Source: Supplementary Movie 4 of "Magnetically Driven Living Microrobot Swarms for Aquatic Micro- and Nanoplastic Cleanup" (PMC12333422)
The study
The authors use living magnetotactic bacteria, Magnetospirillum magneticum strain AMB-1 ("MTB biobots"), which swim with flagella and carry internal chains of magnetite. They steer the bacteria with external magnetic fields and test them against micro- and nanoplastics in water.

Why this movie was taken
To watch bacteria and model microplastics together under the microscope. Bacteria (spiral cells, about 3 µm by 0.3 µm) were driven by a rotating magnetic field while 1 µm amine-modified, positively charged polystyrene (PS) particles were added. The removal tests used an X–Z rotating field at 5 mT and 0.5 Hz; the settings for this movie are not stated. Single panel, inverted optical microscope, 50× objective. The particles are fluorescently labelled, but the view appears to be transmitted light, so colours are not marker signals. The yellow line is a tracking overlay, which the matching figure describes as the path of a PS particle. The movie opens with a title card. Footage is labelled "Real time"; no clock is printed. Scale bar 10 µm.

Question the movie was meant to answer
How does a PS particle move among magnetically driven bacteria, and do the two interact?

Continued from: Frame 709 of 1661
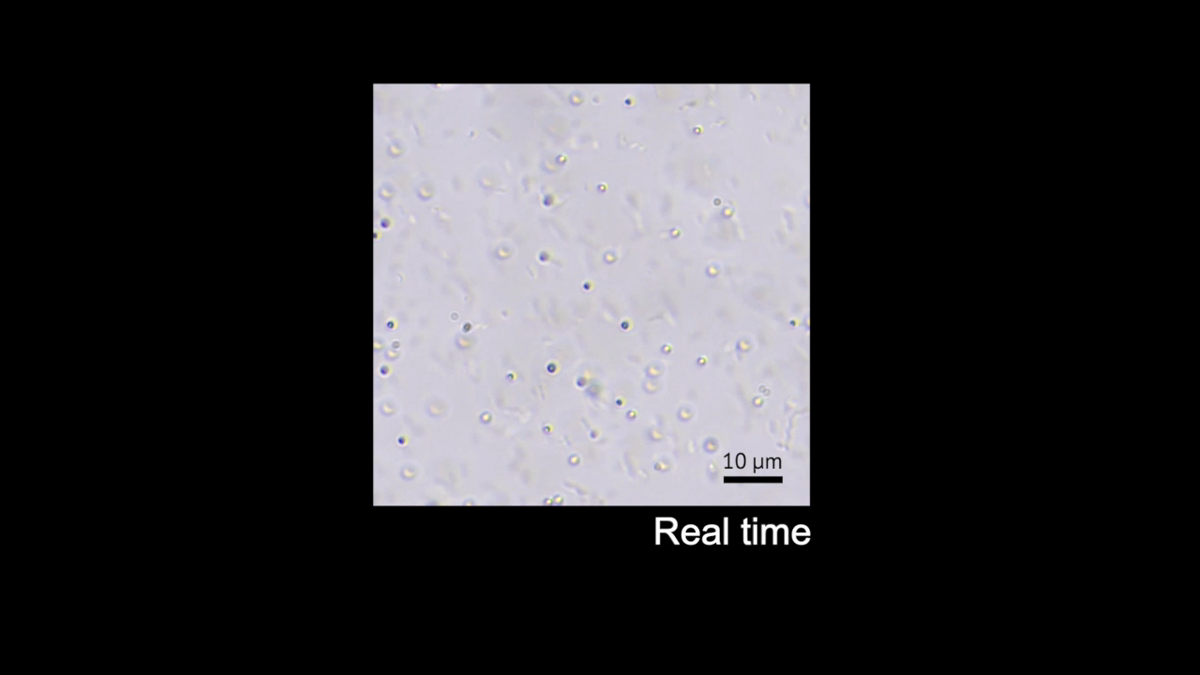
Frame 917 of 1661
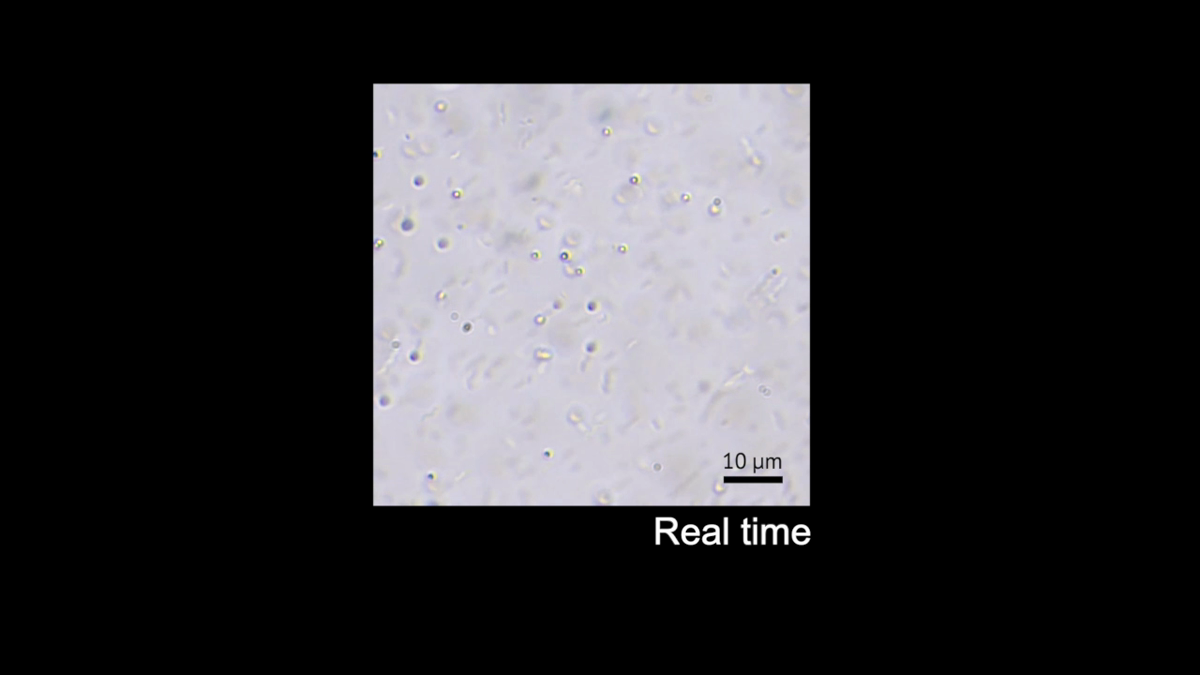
Bacteria are now clearly carrying several beads through the flow. In the lower middle, one polystyrene bead has a well-resolved spiral AMB-1 cell joined to it end-on. The cell swings clockwise around the bead in step with the field and stays attached through about three full turns, while the bead makes small loops and hooks and advances away from the cell, as expected if flagella push from behind and torque on the magnetosome chain steers. The third arrowed bead, with a streak on its trailing side, circles about one and a half times on loops roughly 10 µm wide, at about 14 µm/s relative to the water if playback is 30 frames per second. Late in the interval a smaller bead sweeps another wide arc the same way. These cells point to the same side of their beads at the same time, which fits one field steering them all.

Most other beads simply drift: many travel together in near-matching curves, first right and up, then up and slightly left, so moving together does not by itself show attachment. Fewer beads remain because they leave the view and the incoming water holds fewer, which is not evidence of removal.

The free AMB-1 cells keep turning on the roughly 56-frame cycle. Staying joined end-on through three turns favours adhesion over a passing push, though the force that binds them is not shown. Two other beads stay joined while their axis turns; bead–bead sticking or a shared cell could explain this.

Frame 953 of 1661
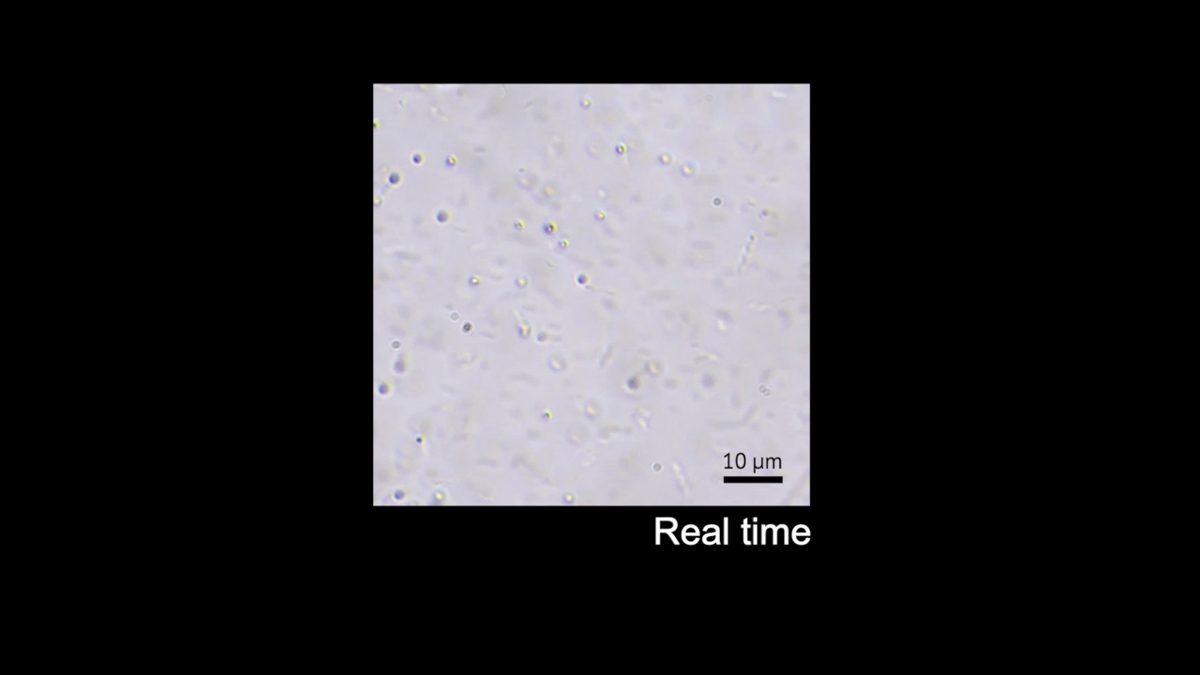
AMB-1 cells go on carrying two polystyrene beads near mid-field. The dark bead with the well-resolved spiral cell and a smaller-looking one each sweep a clockwise arc about 19 µm long, while the neighbouring bead trio drifts only about 5 µm up and left. Both headings turn from roughly rightward, through downward, toward the left; allowing for drift, that is about half a turn in 30 frames, close to the 56-frame field cycle. The smaller bead turns slightly ahead of the dark one.

A cell trails each bead wherever it is clear, swinging round as the bead turns. The flagella probably push from behind at roughly 10–20 µm/s, assuming 30 frames per second, while torque on the magnetosome chain steers. A bead merely nudged should tend to slip off a turning cell, so adhesion, perhaps by opposite charges, is likely; the charge part is untested.

The smaller bead passes close to another bead, which keeps drifting normally. Flow alone would not single out these two.

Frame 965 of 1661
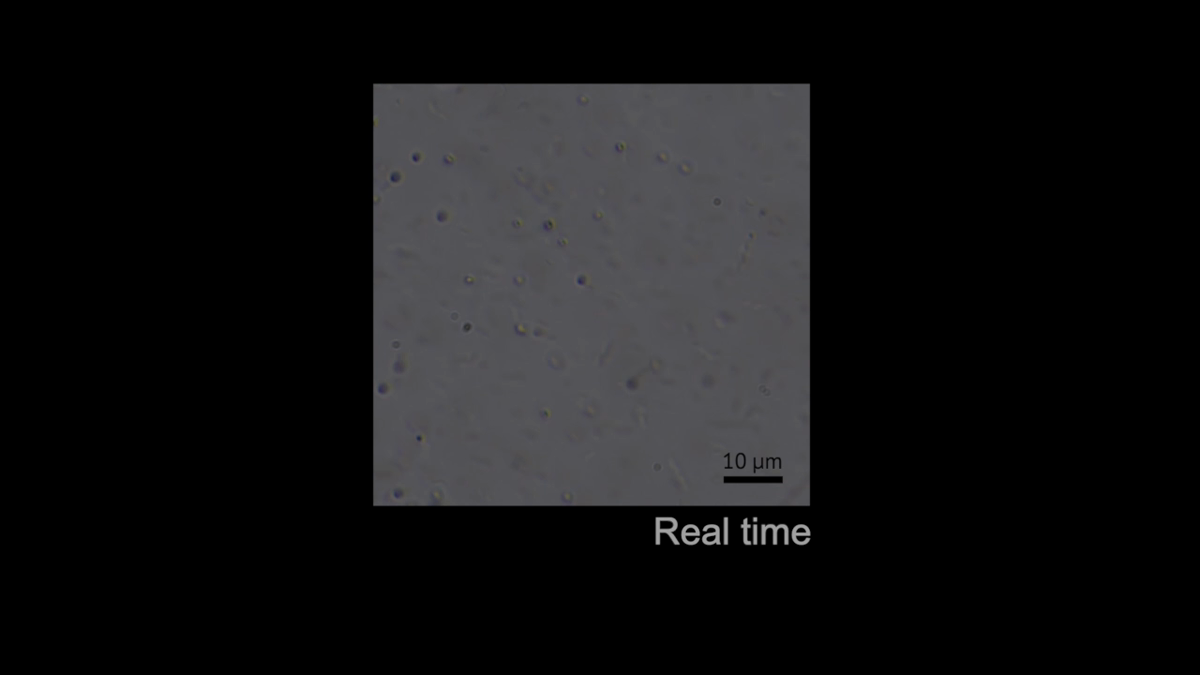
The suspension gives only a few more frames of motion before the image is held and fades out, so the stillness that follows is not stalled swimming or a field effect. In that short time the AMB-1 cells and polystyrene beads still move unequally. The central bead trio drifts about 0.4 µm up and left, while the smaller carried bead to its lower left advances somewhat less than 1 µm, left and now also upward. That fits the next part of its clockwise arc.

A different dark bead, above the two carried ones, has a cell-like streak to its lower right but barely moves and even slips slightly downward. A cell pushing from behind should have driven it up and left, so a streak does not by itself prove thrust in that direction. That cell may be slowing, reversing or working against the flow; a difference in depth is also possible.

These few frames are too short to add anything about how long a bead stays attached.

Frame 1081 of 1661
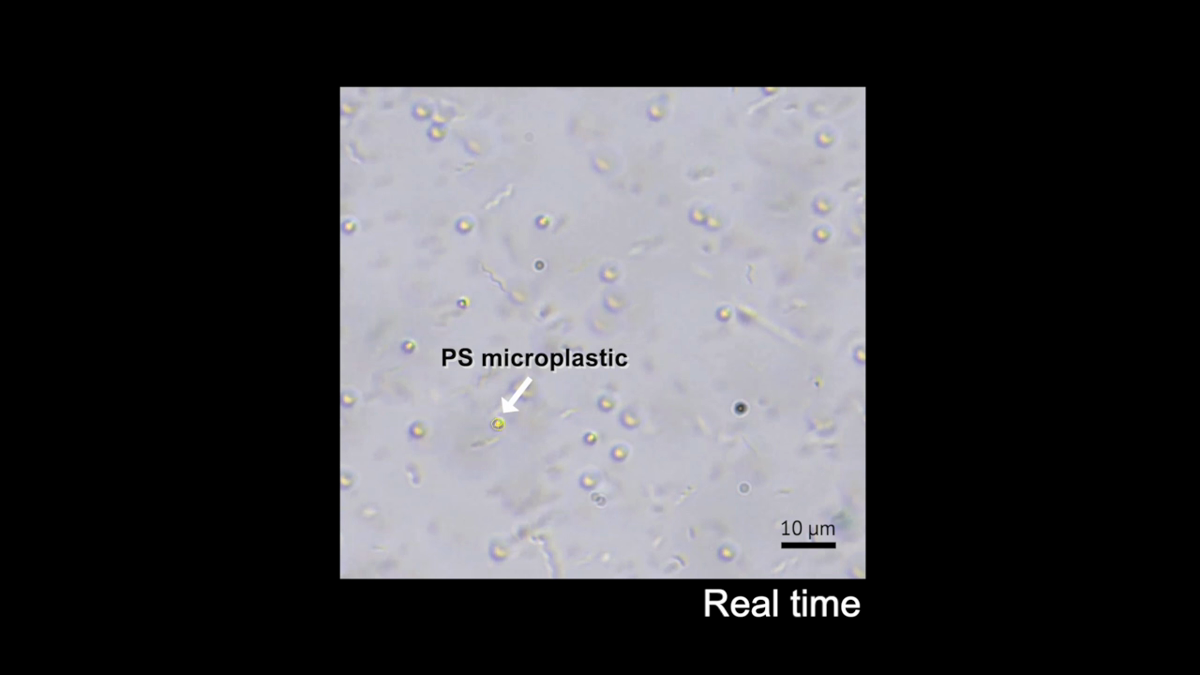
One polystyrene bead is now singled out for tracking among the AMB-1 cells, but whether a bacterium is moving it is still open. The movie cuts to another scene or framing, so the higher number of beads does not mean that beads arrived or were released, and this may replay the earlier experiment rather than repeat it.

A short cell-like body lies just below the marked bead, but a gap seems to separate them, so binding is not shown. Another spiral cell points end-on to a blurred bead, which could be polar contact or overlap at different depths.

The clear spiral cells lie along opposing diagonals. A field twisting every magnetosome chain equally should align them better, so some cells may be weakly magnetic, tilted or held by a surface.

If a cell carries the marked bead, its path should curve with that cell at the field cycle, beyond the drift its neighbours share.

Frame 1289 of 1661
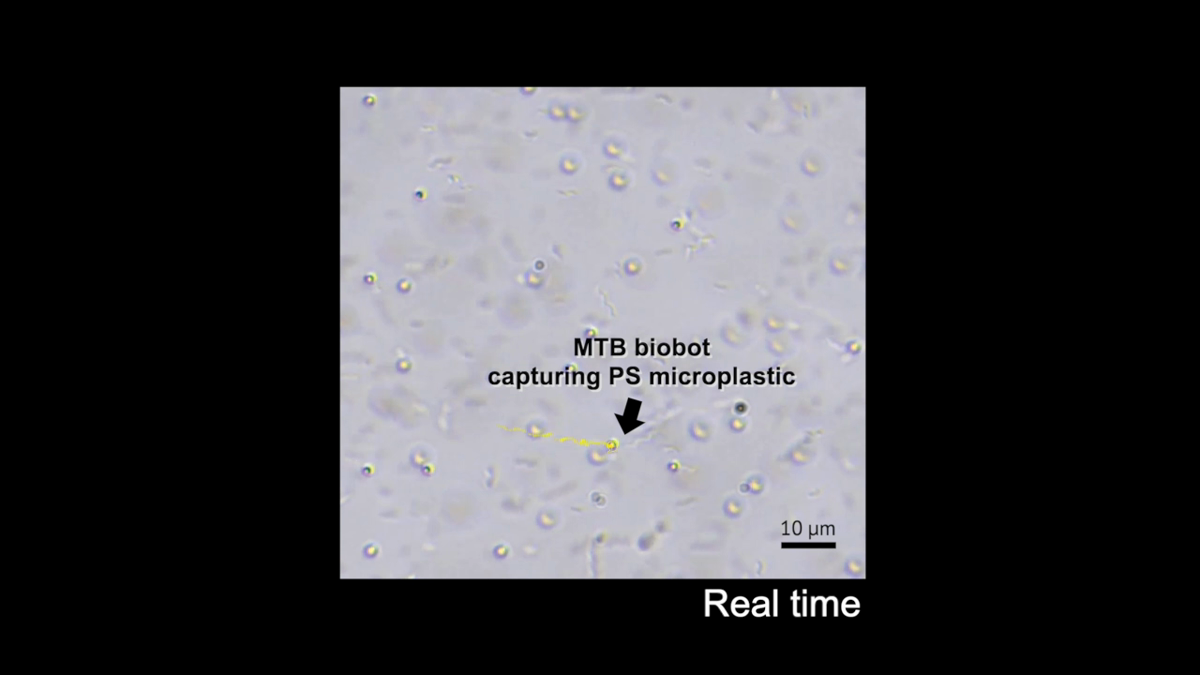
The tracked polystyrene bead mostly rides the flow, and it is not clear that any AMB-1 cell is moving it. After an initial held image, it goes about 21 µm rightward and slightly down on a fine zigzag, without the wide loop I proposed as a test. It keeps pace with its neighbours for about 30 moving frames, then falls behind; most of those followed finish 24–38 µm along, and the blurred bead now beside it simply caught up from behind. A cell might be holding it back, but a slower layer of flow would do the same. A short streak lies just behind the bead for part of the run, and a long wavy cell turns beside it; neither is clearly joined to it. The cells around it keep turning clockwise once per 56 frames or so, so the missing loop does not mean the field is off.

Stronger evidence comes from another bead to the lower right. It rides the flow for about 17 µm, then curves down and slips back about 2 µm while neighbours advance, just when a cell becomes clear on its upper side and swings clockwise to its right. Above, another bead has a spiral cell beside it, but that cell turns about its own middle a few micrometres away instead of swinging round the bead, so nearness is not attachment. The shorter final shifts include a held image under the caption.

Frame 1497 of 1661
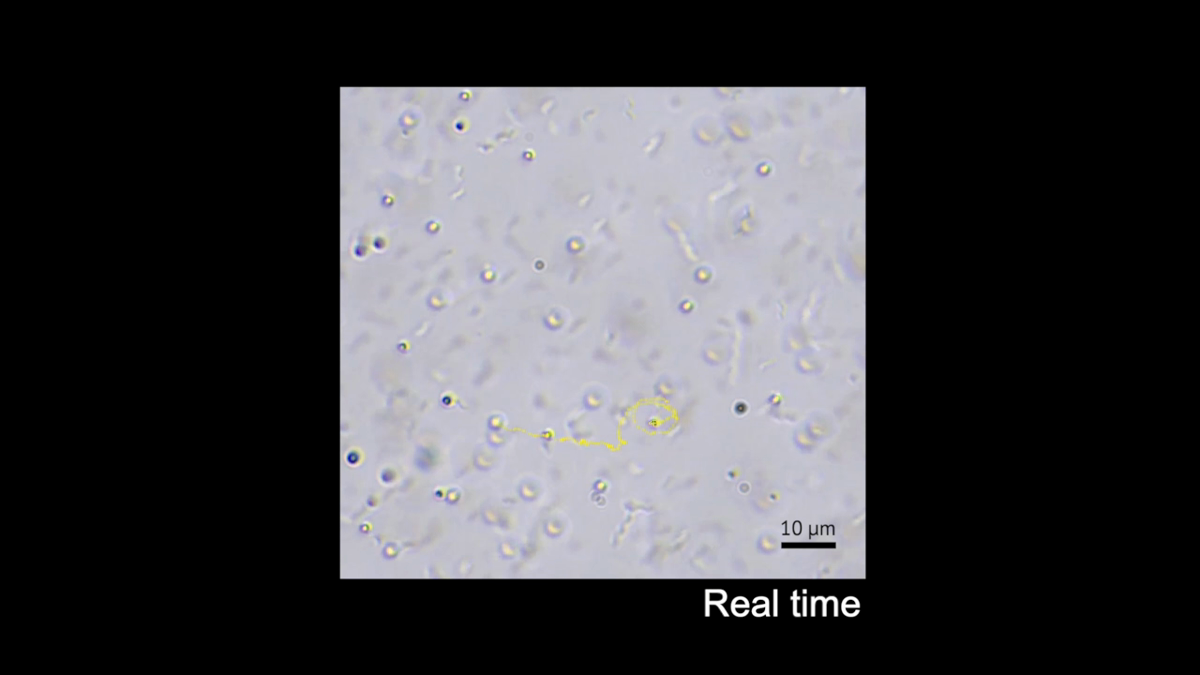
The tracked polystyrene bead is now very probably being driven by an AMB-1 cell. Once the held image ends, it leaves its fine zigzag, climbs, then circles clockwise about one and a half times. The loops are roughly 8 µm wide, so the wide loop I proposed as a test has now appeared.

A wavy cell becomes clear above the bead only as the loop begins. It then swings clockwise right round the bead, to its right, below it, to its left and above it again, in about 60 frames. It lies behind while the bead climbs and while it runs right, as expected if flagella push while torque on the magnetosome chain steers. One loop takes about 45–50 frames, somewhat shorter than the 56-frame field cycle; drift distorts this timing. The rest of the population turns at the same rate before and after the loop begins, so a change in field rotation is unlikely; a cell attaching, shifting its grip or changing tilt fits better, though the moment of contact is not resolved.

Nearby beads drift about 18–23 µm right and upward without looping, and a blurred one passes straight through the loop area, so a vortex is unlikely. Staying paired through these turns favours adhesion, but charge binding remains untested.

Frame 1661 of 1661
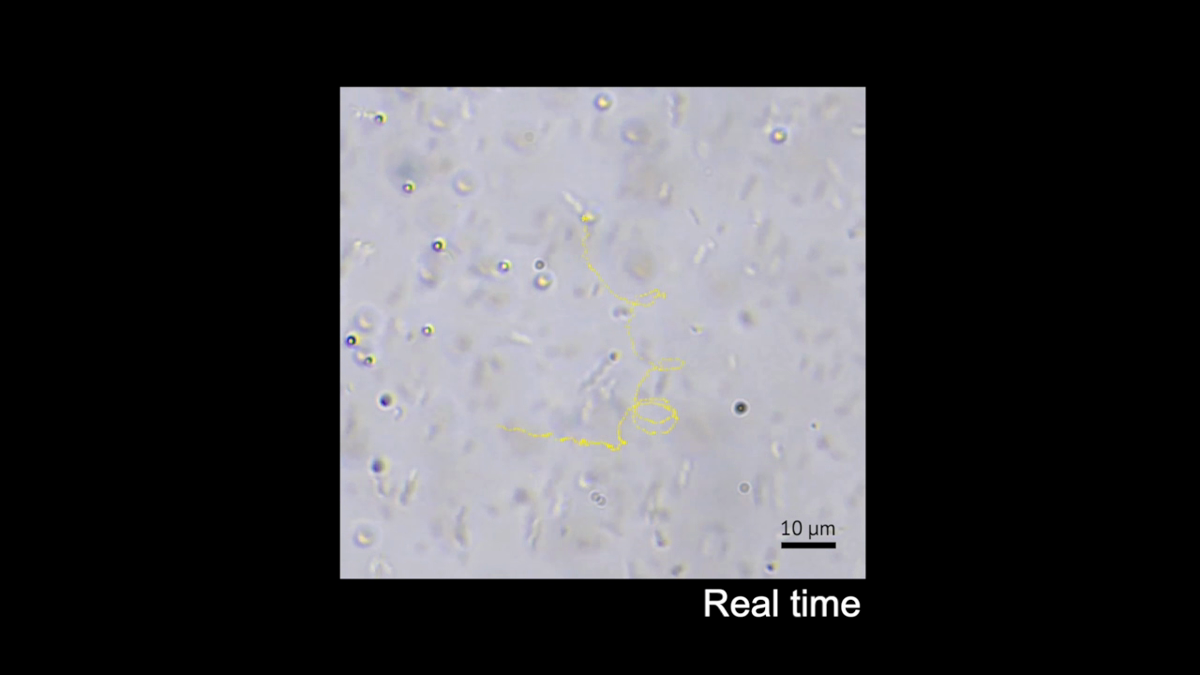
The AMB-1 cell keeps hold of the tracked polystyrene bead, turning clockwise with it through nearly three more cycles. At half-cycle intervals the spiral cell sits below the bead, then above, then below, above and below again, and it ends above and to the left. While the cell swings from below to above, the bead hooks right and back, as expected if flagella push from behind while torque on the magnetosome chain turns the pair. Successive hooks are about 50–55 frames apart, close to the 56-frame field cycle.

The closed loops open into hooks because upward flow strengthens, not because propulsion fails: unpaired beads drift about 30 µm in smooth curves without hooks, while the tracked one travels about 40 µm. In the last 18 frames or so the drawn track stops advancing and the bead itself wobbles within about 2 µm, while its cell swings from below to the upper left. Once the cell is ahead, it probably pushes against the flow, as in the earlier hooks.

This repeated turning supports lasting adhesion. The binding force and removal from the water remain untested; the thinning of beads mainly reflects drift out of view.

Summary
Magnetospirillum magneticum AMB-1 swims with flagella, while magnetic torque on its magnetosome chain steers it. A turning field should therefore bend straight swimming into loops. Before beads appear, the cells' common axis turns clockwise in the image plane once per 56 frames (frames 151–265), roughly 0.5 Hz if playback is 30 frames per second, and one sharp cell loops with it. That rotation continues throughout the footage. Polystyrene beads come into view just after a cut (frames 280–286) and mostly drift together in bulk flow. A few depart from it. One later-arrowed bead already follows a wavy path with a swinging tail (by frame 493), and all three arrowed beads curve round at half speed, one on a loop about 10 µm across (frames 557–705). Another bead carries a well-resolved spiral cell end-on through more than three turns (frames 751–953), while others loop or sweep arcs in step. After another cut, the tracked bead first rides mostly with the flow on a fine zigzag (to frame 1276). It then circles about one and a half times (by frame 1497) and makes hooks about 50–55 frames apart as upward flow strengthens (to frame 1661). A spiral cell turns around it, so flagellar thrust, magnetic steering and flow together probably set its path.

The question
The movie answers this in good part. Most beads simply drift, but several circle at the field cycle while unpaired neighbours follow smooth paths. The tracked bead (frames 1369–1661) and the end-on pair (frames 751–953) both keep a visible spiral cell that swings around them in step with the population, so sustained interaction and carriage by a bacterium are very likely. In the paper's bead-free companion movie with X–Y rotation, marked cells trace similar closed circles, about 13–15 µm wide in about 50 frames, which fits the cell rather than the bead supplying the motion. Contact at the surface is not resolved, and there is no bead-only or non-magnetic control under the same flow. The movie therefore does not show that charge causes binding, how often capture occurs, or that beads are removed from the water.

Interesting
First, two carried beads moved about 145° apart while their streaks lay within about 40° of one diagonal, on opposite sides of the beads, and both streaks turned clockwise together (frames 694–715). Other carried beads kept their cells on the same side (frames 751–917). The field may set the axis while each cell's flagella choose the direction along it, but different lags behind the field could contribute; I am moderately unsure. Reversing the field while tracking labelled flagella would test it.

Second, the tracked bead changed from a fine zigzag to wide loops when motion resumed after frame 1366, just as a cell became clear above it. The population turned at the same rate before and after, so a change in field rotation is unlikely; attachment or a shifted grip is more likely, but the contact itself is not seen. Faster imaging at several depths would help.

Third, the best-resolved cell holds its bead at one pole and pushes it from behind. In other work, AMB-1 swims with a pushing lagging flagellum and a leading one that rotates around the cell body (PMC13154873), so a bead at the front would sit beside the leading flagellum. Whether the bead sticks to the envelope or is caught by that flagellum is open. Confidence in the polar position is moderate to high, in its meaning low. Labelled flagella, and cells lacking flagella as a control, would test it.

